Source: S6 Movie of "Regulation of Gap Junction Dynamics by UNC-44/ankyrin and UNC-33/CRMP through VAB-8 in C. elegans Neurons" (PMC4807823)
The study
The authors use the PLM touch neurons of living C. elegans, which have a cell body in the tail and a long axon running forward, to ask how gap junctions are regulated. They label the gap junction channel protein UNC-9 (an innexin) with GFP and compare control animals with mutants.

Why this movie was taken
It is one of three matching movies (control, unc-33 loss of function, unc-44 loss of function) of GFP::UNC-9 at gap junction zone 1 of PLM. This one is the unc-44 mutant; unc-44 encodes the worm's only ankyrin. One-day adults were immobilised in levamisole on agar pads. Single panel, apparently inverted grey (darker = more GFP). The caption says the strong puncta were put out of focus so that movement could be seen. Coloured triangles are not explained in the paper. Methods give 8 frames per second and roughly 30-40 s per movie; no clock or scale bar is visible in the frames supplied.

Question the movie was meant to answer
Do GFP::UNC-9 particles move along the process in this mutant, and if so in which directions relative to the gap junctions?

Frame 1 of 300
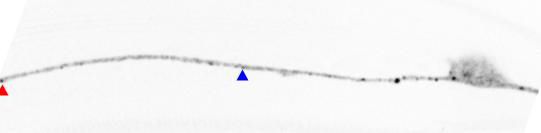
The PLM touch neuron makes the innexin UNC-9 in its tail cell body and supplies it to a long axon, where innexin channels cluster into gap junctions that couple PLM electrically to partner neurons. As a membrane protein, UNC-9 should pass through the ER and Golgi and then travel in vesicles. In other work, PLM axonal microtubules point mostly plus-end outward, so kinesins would carry cargo away from the soma and dynein would bring it back. Ankyrin UNC-44, with UNC-33/CRMP, helps organise and anchor neuronal microtubules, so its loss could alter delivery or removal of channels. The movie tests whether GFP::UNC-9 particles still move here, and which way.

At the start, the mutant neuron still exports UNC-9: the soma holds mottled GFP, probably in secretory compartments and at the surface, and faint signal continues along the whole visible axon. The strongest puncta lie in the axon close to the soma, with smaller ones farther out and one in the process on the soma's opposite side. The dark proximal puncta could be junctional plaques or stalled cargo. The two triangles probably mark particles to follow. One still frame cannot separate moving carriers from anchored clusters, and deliberate defocusing makes punctum brightness a poor measure of junction size.

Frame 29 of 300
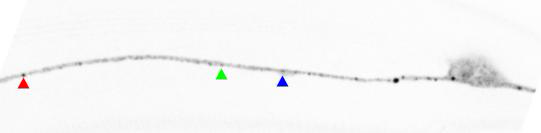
Without ankyrin, PLM still moves UNC-9 along its axon in both directions. Two faint GFP::UNC-9 particles travel toward the soma. The one in mid-axon runs, pauses for about half a second, runs again and halts near the end where a small punctum already stood; the more distal one barely shifts for about 1.5 s and then sets off. A third, marked just distal to the mid-axon particle, heads away from the soma more slowly, covering about a fifth of a soma length. Two small unmarked puncta between mid-axon and the strong proximal punctum also shift outward in the first 2 s, by roughly an eighth of a soma length each, while puncta on either side of them stay put.

The mid-axon particle crosses about 0.7 of a soma length in 3.5 s (at 8 frames per second). Such directed runs fit motor-driven vesicles better than channels diffusing in the membrane. Dynein probably carries the returning particles and kinesin the outgoing ones, but direction alone cannot identify the motor if this mutant's microtubules are misoriented.

The strong puncta near the soma hold their places, as anchored junctional plaques or stalled cargo would. Some smaller puncta evidently are carriers rather than junctions.

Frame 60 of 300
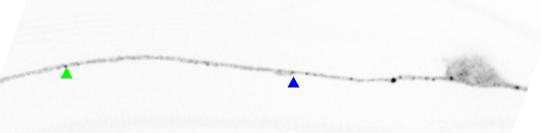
The mutant neuron keeps carrying UNC-9 toward its soma, but the two soma-directed carriers behave differently. The distal particle runs steadily without an obvious stop, covering about three quarters of a soma length in about 4 s; its path is continuous although its marker changes partway. The mid-axon particle stays at its stopping place for roughly 2.5 s, runs about a fifth of a soma length in the same direction within about a second, and halts again at another small punctum that was already there. The outward particle creeps a little farther, stops within the first second and then holds its place after its marker disappears.

A pause followed by travel in the same direction fits a vesicle whose motors temporarily disengage, or that meets a microtubule end or obstacle, better than free diffusion. In C. elegans motor neurons, synaptic vesicle precursors pause mostly at microtubule ends (PMC7873188). Ankyrin loss could make such gaps commoner, but cargo in normal axons pauses too. The strong puncta on both sides of the soma stay in place, so no exchange between them and the moving carriers is visible yet.

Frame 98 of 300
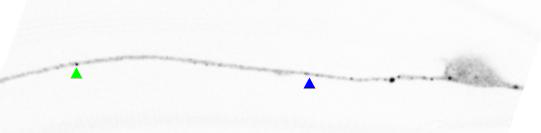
Both marked UNC-9 carriers in the ankyrin mutant alternate between stopping and running toward the soma, and they do so independently. The distal one advances for roughly 1.2 s, then halts and holds its place for the remaining 3.5 s. The one nearer the soma does the reverse: it stays put for about 3.4 s, then sets off and covers roughly a quarter of a soma length in about 1.4 s, running over a small stationary punctum without stopping there. Because one stops while the other later starts, drift of the worm cannot explain the movement.

The distal carrier halts exactly on a small punctum that was already there when the movie began, and the two merge into one darker spot. Overlap of their GFP explains the darkening; whether they touch or exchange channels is not shown. A fixed cluster could mark a tether, an organelle or a microtubule end where motors lose their grip. Yet the other carrier passes such a punctum freely, so a punctum does not always stop cargo. Neither carrier has reached the strong proximal puncta, which remain fixed, so delivery to or removal from junctions is still not shown. No outward particle is marked here.

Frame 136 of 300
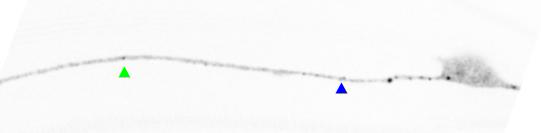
The ankyrin mutant's axon now carries UNC-9 in both directions at once. The carrier nearer the soma advances to a small stationary punctum, overlaps it for just over a second, then continues soma-ward, leaving that punctum in place. Meanwhile a small, unmarked punctum closer to the soma, initially still, creeps outward by about an eighth of a soma length and has stopped again by the time the carrier reaches it. The two overlap at the end, and the frames cannot yet show whether they pass, stall or fuse. In mid-axon a much fainter unmarked particle starts running outward as well.

The distal carrier stays halted for about another second, then runs soma-ward for about four fifths of a soma length in 3.6 s. It leaves a fainter spot at its stopping place, about as strong as the punctum that stood there just before it arrived. The carrier therefore probably overlapped that cluster and moved on, rather than joining it for good.

Opposing movement on one axon could reflect kinesin and dynein on uniformly oriented microtubules, or mixed polarity. The strong proximal puncta remain fixed, with no visible exchange.

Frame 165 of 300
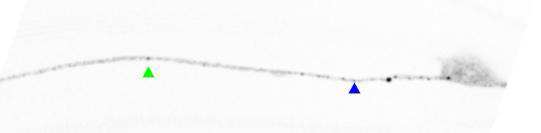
The ankyrin mutant's axon keeps moving UNC-9 toward the soma, with each carrier again pausing on its own schedule. The distal one barely advances for about 1.8 s, then resumes at close to its earlier running speed, covering about two fifths of a soma length in all. The one nearer the soma stays over the halted punctum for about a second, emerges on its soma side, creeps on for about another 1.5 s and then almost halts, still about 0.6 of a soma length short of the strong proximal punctum.

The small punctum remains where that carrier met it, with the marked carrier now on its soma side. Since the punctum had already stopped, the carrier probably moved past it rather than fusing for good, although their overlap leaves identity uncertain. In mid-axon, the very faint unmarked particle keeps going outward until it merges with a fixed punctum near the end. Passing and opposing traffic would suit an axon with several parallel microtubules, where cargoes need not block each other.

The strong proximal punctum stays fixed, with no visible exchange. The punctum in the process beyond the soma disappears only because the image edge crosses it.

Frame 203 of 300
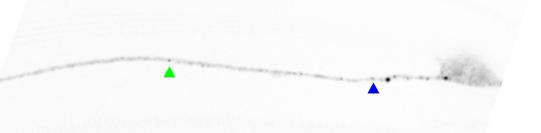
The mutant axon brings its nearer UNC-9 carrier almost to the strong proximal punctum, where the carrier stalls. It advances for about 2.4 s, covering roughly a third of a soma length, then holds for the remaining 2.4 s or so about a quarter of a soma length short of the punctum. Only a very faint GFP signal preceded it at this stopping point, so the carrier may be held at a small local cluster, or its motors may have lost their grip on the microtubule.

The distal carrier continues its run at about the same speed for another third of a soma length in 1.6 s, then stays nearly still for about 3 s. The two stops come close together, but given their earlier independence this is probably coincidence.

The carrier near the presumed junction could be approaching to deliver channels or simply passing on its way to the soma. The strong punctum neither moves nor visibly merges with it, so neither is shown. No outward carrier is clear here.

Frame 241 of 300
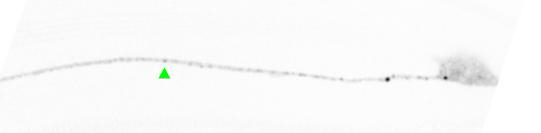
The ankyrin mutant's nearer UNC-9 carrier finally reaches the presumed junction, while the distal carrier reverses direction. The nearer one stays almost still for about 0.8 s, then moves soma-ward again, closing to about an eighth of a soma length from the strong punctum by 2.4 s. Within the next 0.8 s it can no longer be told apart from the punctum. It may have docked or fused there, continued past, or faded from view. No new particle is clear on the soma side. The punctum does not visibly grow, but its signal is near saturation, so a small addition could not be seen.

The distal carrier advances about an eighth of a soma length soma-ward within a second and holds for about 1.5 s. It then travels about a sixth of a soma length outward in 1.4 s, stopping close to where it had waited before. A faint unmarked particle in mid-axon seems to make a similar excursion from a fixed punctum and back. The strong punctum stays fixed, so drift cannot explain this. Probably the vesicle carries both kinesin and dynein, or it switched to an oppositely oriented microtubule; the reversal alone cannot distinguish these.

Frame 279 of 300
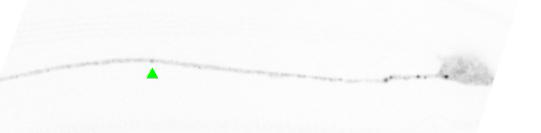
The ankyrin mutant's distal UNC-9 carrier keeps travelling away from the soma after its reversal, so the turn was more than a brief back-step. It barely moves for about 2 s, then runs outward by roughly a sixth of a soma length in about 0.8 s. After pausing for about 1.5 s, it starts another short outward step. The strong proximal punctum barely shifts meanwhile, so this is transport rather than drift.

Smaller puncta closer to the soma are mobile too. The one that the nearer carrier had lingered over now travels soma-ward by about a quarter of a soma length. Just distal to it, a faint particle that has separated from a fixed punctum waits on its soma side for about 3 s and then turns back outward. Some small puncta are thus waiting carriers rather than permanent clusters.

Resuming outward after a pause suggests that the distal carrier stayed engaged with an outward-driving motor or track, probably kinesin on plus-end-out microtubules; dynein on a misoriented microtubule could do the same. No carrier clearly emerges on the soma side of the presumed junction. The strong punctum looks paler at the end while small puncta between it and the soma darken in place; a focus change explains this better than channels leaving.

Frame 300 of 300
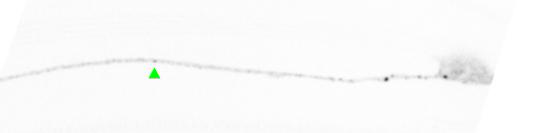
The ankyrin mutant's distal UNC-9 carrier stops making outward progress and shuttles locally. It finishes a short outward step, moves back soma-ward by roughly a tenth to a sixth of a soma length in about 0.8 s, then wavers, ending only slightly soma-ward of where it began. The strong proximal punctum stays put, so this is not drift, though the smallest shifts approach tracking error. Probably opposing motors on one vesicle alternate without either winning, or the vesicle is loosely tethered. Elsewhere, the faint particle that had turned back merges again with its fixed punctum, and another very faint unmarked one runs outward in mid-axon for about a third of a soma length.

The proximal punctum darkens again while the small puncta between it and the soma fade, supporting a focus change rather than channel loss.

Across the movie, UNC-9 particles move both ways without ankyrin; the longest runs are soma-ward, with frequent pauses and several reversals. One carrier reached a presumed junction, but insertion or removal was never shown. The matching control neuron also shows runs, pauses and movement in both directions, so none of these is by itself an ankyrin effect; comparing rates needs many neurons.

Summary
The PLM neuron probably makes UNC-9 in its soma, sends it along the axon in vesicles and clusters it into gap junctions. Without ankyrin, this transport still runs. From 0 to 7 s, two GFP::UNC-9 carriers travel toward the soma while a third, and two small unmarked puncta, move short distances outward. From 7 to 20 s, the two soma-directed carriers alternate runs with pauses of about 1-5 s, independently of each other. Several pauses fall on small puncta that were already there. The nearer carrier overlaps a punctum that had just crept outward and halted, at about 17 s, and has probably passed it by 20 s. It stalls near the strong proximal punctum, a presumed junction, at about 23-26 s and becomes indistinguishable from it by about 28 s. The distal carrier covers over two and a half soma lengths in the first 20 s, reverses at about 28 s, moves outward in short bouts, then shuttles locally until 37 s. Late on, small puncta that had been still also move. Run, pause and reversal suggest motors on microtubules, probably dynein and kinesin. The strong puncta stay fixed throughout, as anchored plaques or stalled cargo would.

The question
Yes, particles move, and in both directions. The longest runs go soma-ward, which from the distal axon is also toward the presumed junctions (compare frames 1, 60 and 165). Outward movement is shorter but not rare: a marked particle and two unmarked puncta in frames 1-35, another step in frames 108-130, a faint runner in frames 116-160, the reversed distal carrier in frames 223-282 and a second faint runner in frames 258-299. One carrier reaches the strong punctum by about frame 225, but no carrier is seen leaving it, and nothing clearly travels between it and the soma. The movie answers clearly that movement occurs and is bidirectional. It answers only partly about junctions, because delivery, removal and passage are not resolved. The matching control neuron also shows bidirectional movement with pauses, as reported for PLM UNC-9 in otherwise normal animals (PMC13741927). A few particles in one neuron cannot establish a directional bias or an ankyrin effect.

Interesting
1. The distal carrier reverses after a long soma-ward journey (frames 211-282), first backing up to about where it had waited before. It may carry opposing motors or have switched to an oppositely oriented microtubule. The reversal is fairly certain, the cause is not. In the PVD neuron, losing the ankyrin-CRMP anchor lets microtubules slide and lose their polarity (PMC7159925). Imaging EB comets (EBP-2::GFP) alongside UNC-9 would map polarity here, and motor mutants would test which motors drive it.

2. Carriers often stop on small puncta already present: the distal one at frames 70-107, the nearer one at about frames 26-50, 59-87, 109-119 and 136-145. They also cross some puncta without stopping and pause where none is clear, and some puncta later move. Such puncta could be waiting carriers collected at microtubule ends, organelles or tethering sites. Confidence is moderate for the overlaps and low for their cause, because puncta are dense. Co-imaging microtubule ends or mitochondria, and comparing pause positions with chance in control and mutant, would test it.

3. The strong punctum neither moves nor visibly grows when a carrier arrives (frames 203-241). Mature clusters may exchange channels slowly, or the carrier may simply pass. Confidence is low, because the punctum is nearly saturated and the movie bleaches, so a faint vesicle's contribution is hidden. Bleaching the punctum, or photoconverting UNC-9 there or in the carriers, would reveal arrival, exit or passage.

